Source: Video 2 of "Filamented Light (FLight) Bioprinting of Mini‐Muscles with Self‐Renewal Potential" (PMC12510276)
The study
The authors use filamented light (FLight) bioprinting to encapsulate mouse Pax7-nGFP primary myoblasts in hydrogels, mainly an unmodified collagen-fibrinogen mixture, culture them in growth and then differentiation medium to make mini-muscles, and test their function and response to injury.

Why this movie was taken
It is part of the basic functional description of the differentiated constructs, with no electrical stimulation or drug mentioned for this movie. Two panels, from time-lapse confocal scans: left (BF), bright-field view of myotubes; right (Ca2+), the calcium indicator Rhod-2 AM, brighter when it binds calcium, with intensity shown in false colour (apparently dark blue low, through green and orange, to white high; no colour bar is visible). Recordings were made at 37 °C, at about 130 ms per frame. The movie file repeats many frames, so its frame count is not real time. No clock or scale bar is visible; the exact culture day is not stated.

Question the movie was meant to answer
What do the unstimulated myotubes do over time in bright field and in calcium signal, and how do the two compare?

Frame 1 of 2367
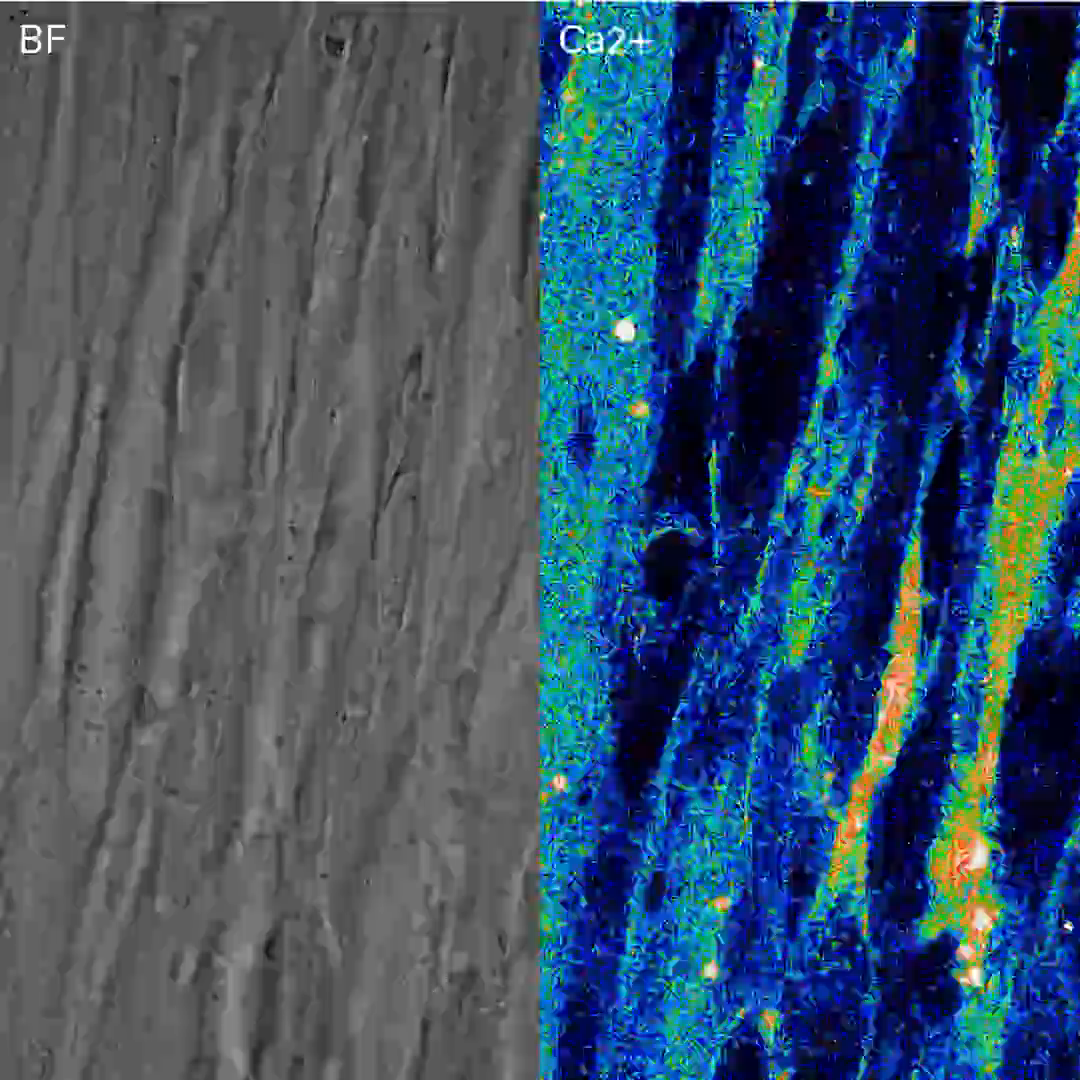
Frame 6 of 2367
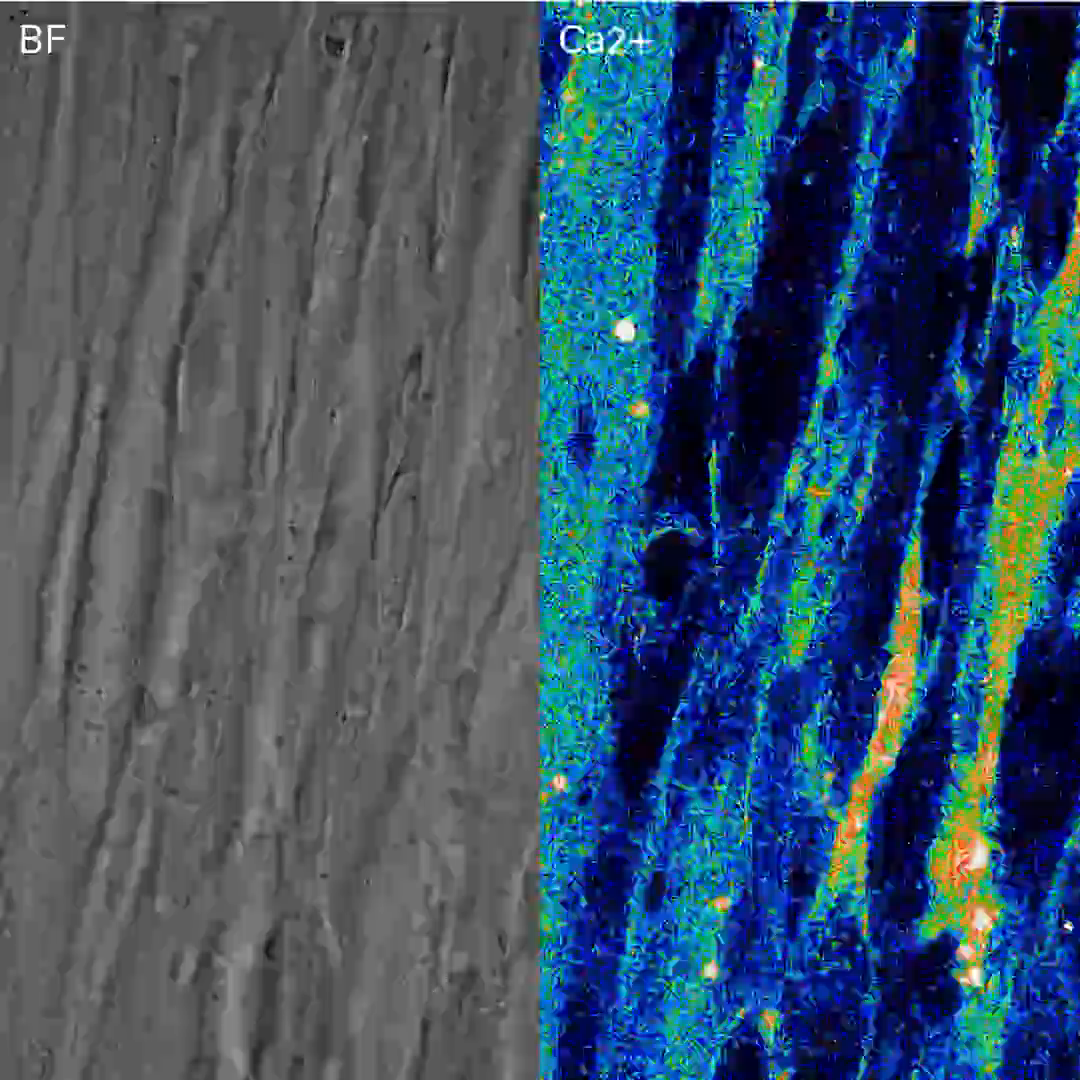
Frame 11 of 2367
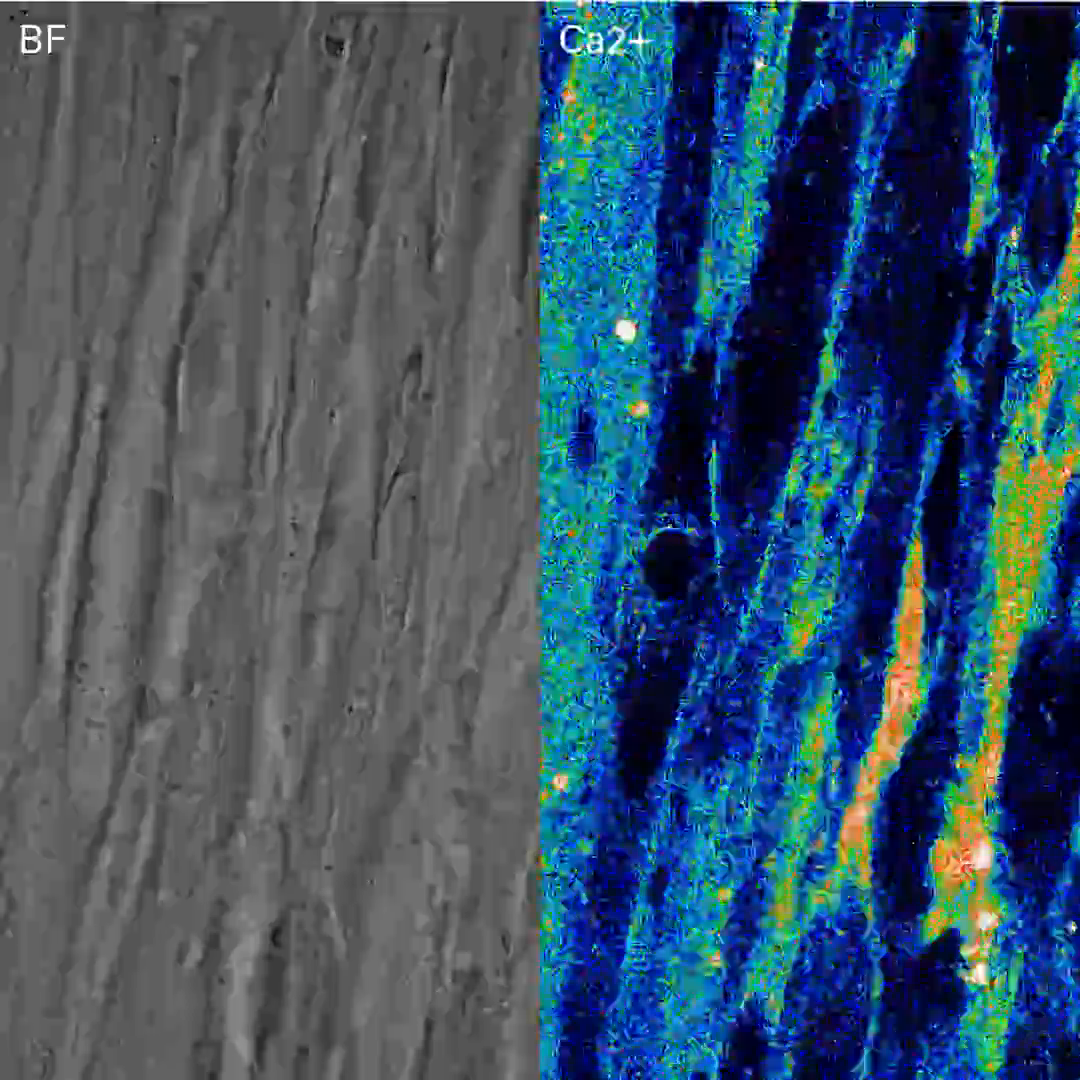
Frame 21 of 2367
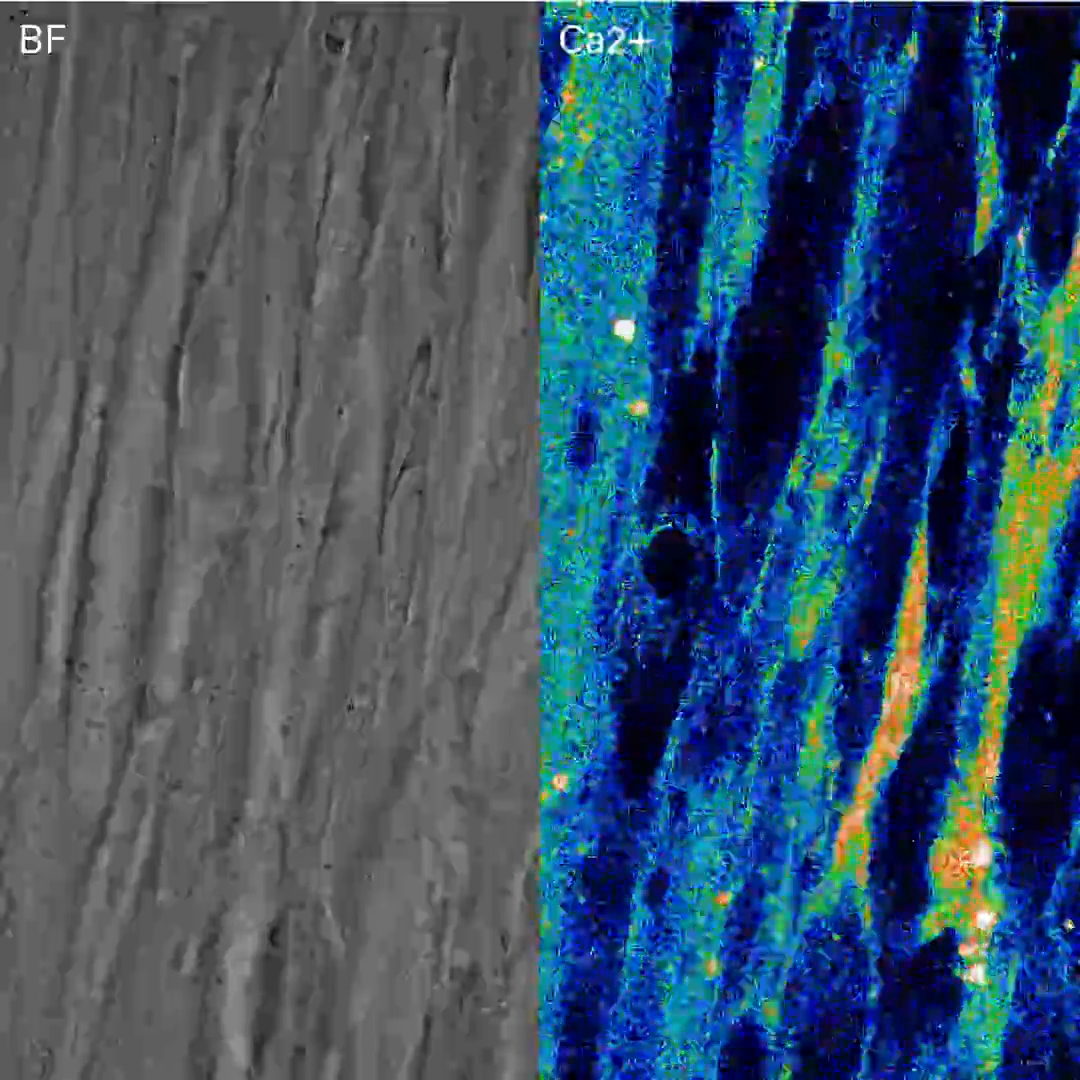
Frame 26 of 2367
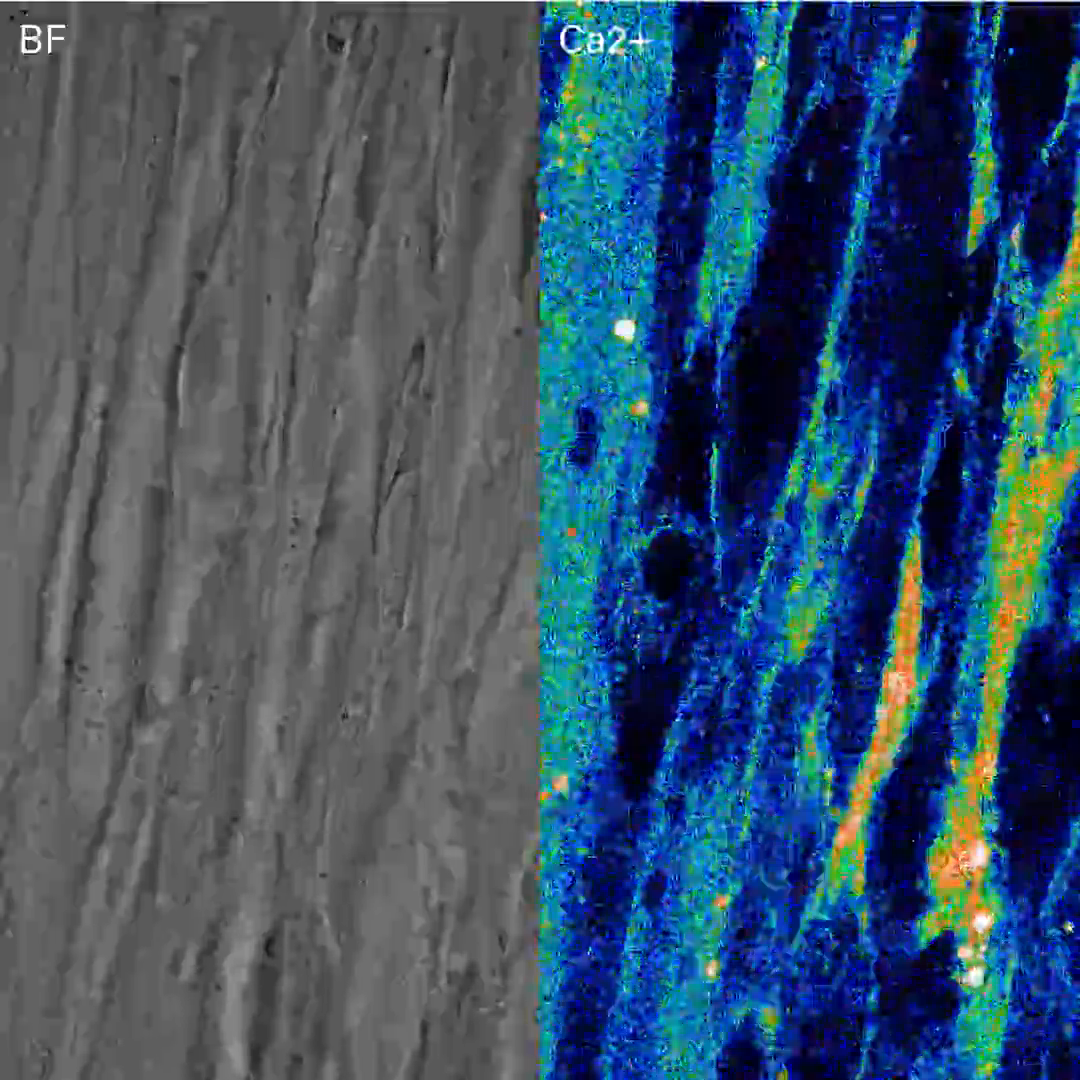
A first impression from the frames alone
One or two unstimulated myotubes fire like a metronome while their neighbours stay steady. Frames: the same slender myotube repeatedly jumps from low to intermediate-high Rhod-2 and recovers. The notes count about 107 events, one per about 22 file frames. The kymograph crosses the edge of the central slender myotube and shows near-evenly spaced stripes from start to end, with no obvious pause or run-down. Knowledge: aneural cultured myotubes can fire spontaneously, with depolarisation, RyR1 release and SERCA reuptake in each cycle. Inference: such even spacing in so few cells points to a cell-autonomous pacemaker, from membrane currents or a store-membrane feedback loop, rather than random firing or a construct-wide signal. Unreported pacing that captured only the most excitable cell is an alternative. The trigger and the reason this cell differs are not explained.

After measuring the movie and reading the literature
One unstimulated myotube fires like a metronome
In one view of a nerve-free printed muscle, one of five muscle-cell regions measured, with no stimulation mentioned, gave 107 evenly spaced calcium pulses in 39 seconds without missing a beat; what drives it was not tested.

What drives this cell was not tested: there is no voltage recording, drug, stimulator log or unscanned control for this field. What follows is what can be seen.

A long, thin myotube crosses the calcium panel from the top to the lower middle and flashes repeatedly while the four other regions I measured hold nearly steady. The first reader's observation is right.

The file repeats each scan about eight times, leaving 300 real scans over about 39 s. With only 2.8 scans per flash, the rhythm might have been an alias. Because each scan sweeps down the myotube, its rows sample different moments, and the phase advances as expected for a true rate near 2.7 Hz, opposite in sign to the next alias. The rebuilt trace has 107 events with no missed beat, a mean interval near 367 ms and a coefficient of variation of 2.1% (3.0% by a cruder threshold), with timing error near 2 ms. An apparent dropped beat and one long interval were my scan-assignment errors.

The upper and lower slender parts flash together within a few milliseconds, so this is one cell or two tightly joined. Over a wide window it gains 25-32%; the others change by +5, -3, +0.7 and +0.2%. Neighbours show paired edges, the mark of sideways displacement. Two findings cut the other way: calcium and motion waveforms are nearly alike, and motion spreads over much of the right half of the view. Some motion contribution, or an unseen contracting cell, remains possible.

Self-generated, action-potential-like firing is the best reading, at about 65%. Timing errors accumulate and the rate matches none of the authors' pacing settings. But the timing is nearly flat for the first 140 scans and the accumulation is not monotonic, so an external clock is unlikely rather than excluded. Whether the clock lies in the membrane or the calcium store is untested, and the trigger may lie outside the view.

The paper plots this calcium train, about 27 peaks in 10 s, and marks the flashing cell with arrows, while calling the contractions irregular in frequency. It does not give interval statistics in the passages read. Four of four drug-treated fields have narrow rhythms; neither of two untreated bright-field recordings is metronomic. The claim therefore covers one cell in one field.

Autonomous firing of aneural muscle is known from cultured myotubes and fibrillating denervated fibres. This is a clean new case of that kind. The next test is fast line scans with a voltage dye and tetrodotoxin.

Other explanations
Trigger or beating partner outside the field, about 12%: both ends of the myotube region leave or near the frame edge; not testable here.
Unreported pacing, about 8%. For: very even intervals; early timing residual nearly flat; the authors pace other samples. Against: 2.73 Hz is not 1, 2 or 5 Hz; later wander; movie labelled spontaneous; 4 of 4 neighbours not captured. 5 Hz aliasing needs reversed row phase and about 0.342-0.345 rather than 0.358 cycles/scan.
Focus or motion artefact, about 7%. For: calcium and motion waveforms nearly alike, calcium leading half-rise by only about 5 ms, similar decay. Against: +25 to +32% net in this cell, while co-moving neighbours show +5% and -3%. A z-motion test was not possible with one focal plane.
Light-induced firing, about 7%. For: no unscanned record. Against locking to the scan: period is 2.79 scans and drifts. A tonic light effect is untested.
Frame-repeat or codec artefact, about 1%: after correction the rhythm remains, localised and with an asymmetric waveform.

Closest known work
Nearest: PMC12510276 (source, opened): same field and calcium train plotted. Left as new: the 2.1% CV over 107 beats, the row-based alias test, and that 1 of 5 regions fires.
PMC5095645 (opened passages): spontaneous action potentials in contracting cultured rat myotubes on electrode arrays. Same: aneural spontaneous firing. Differs: 2D, bursts often concomitant across electrodes; no steady single-cell metronome in the passages read.
PMC4273590 (opened passages): denervated fibres fibrillate by spontaneous sodium-channel action potentials; cultured myotubes also express Nav1.5; cites Purves and Sakmann 1974 (not opened). Same class of autonomous muscle firing. Differs: no calcium imaging or interval statistics; says primary human myotubes commonly do not contract spontaneously.
PMC5760720 (abstract only): spontaneously contracting human myotubes; engineered bundles with calcium transients.
Established knowledge, not opened: regular fibrillation of denervated fibres.

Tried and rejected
A uniform 7.896-frame scan clock gave false phase bumps near scans 130 and 245. Automatic segmentation then gave a duplicate scan (138), hence a false 3.7-scan interval, and a wrong sample (scan 201), hence a false 'failed beat'; both vanished when I corrected these two scans by hand. A second independent rhythm: only 2 and 7 pixels stood out at 0.18 and 0.23 cycles/scan, against 2505 at the main rhythm. The single strongest off-rhythm block scored 64x median at 0.183 and is unexplained. A slow calcium wave was rejected because row phase equals the scan delay.

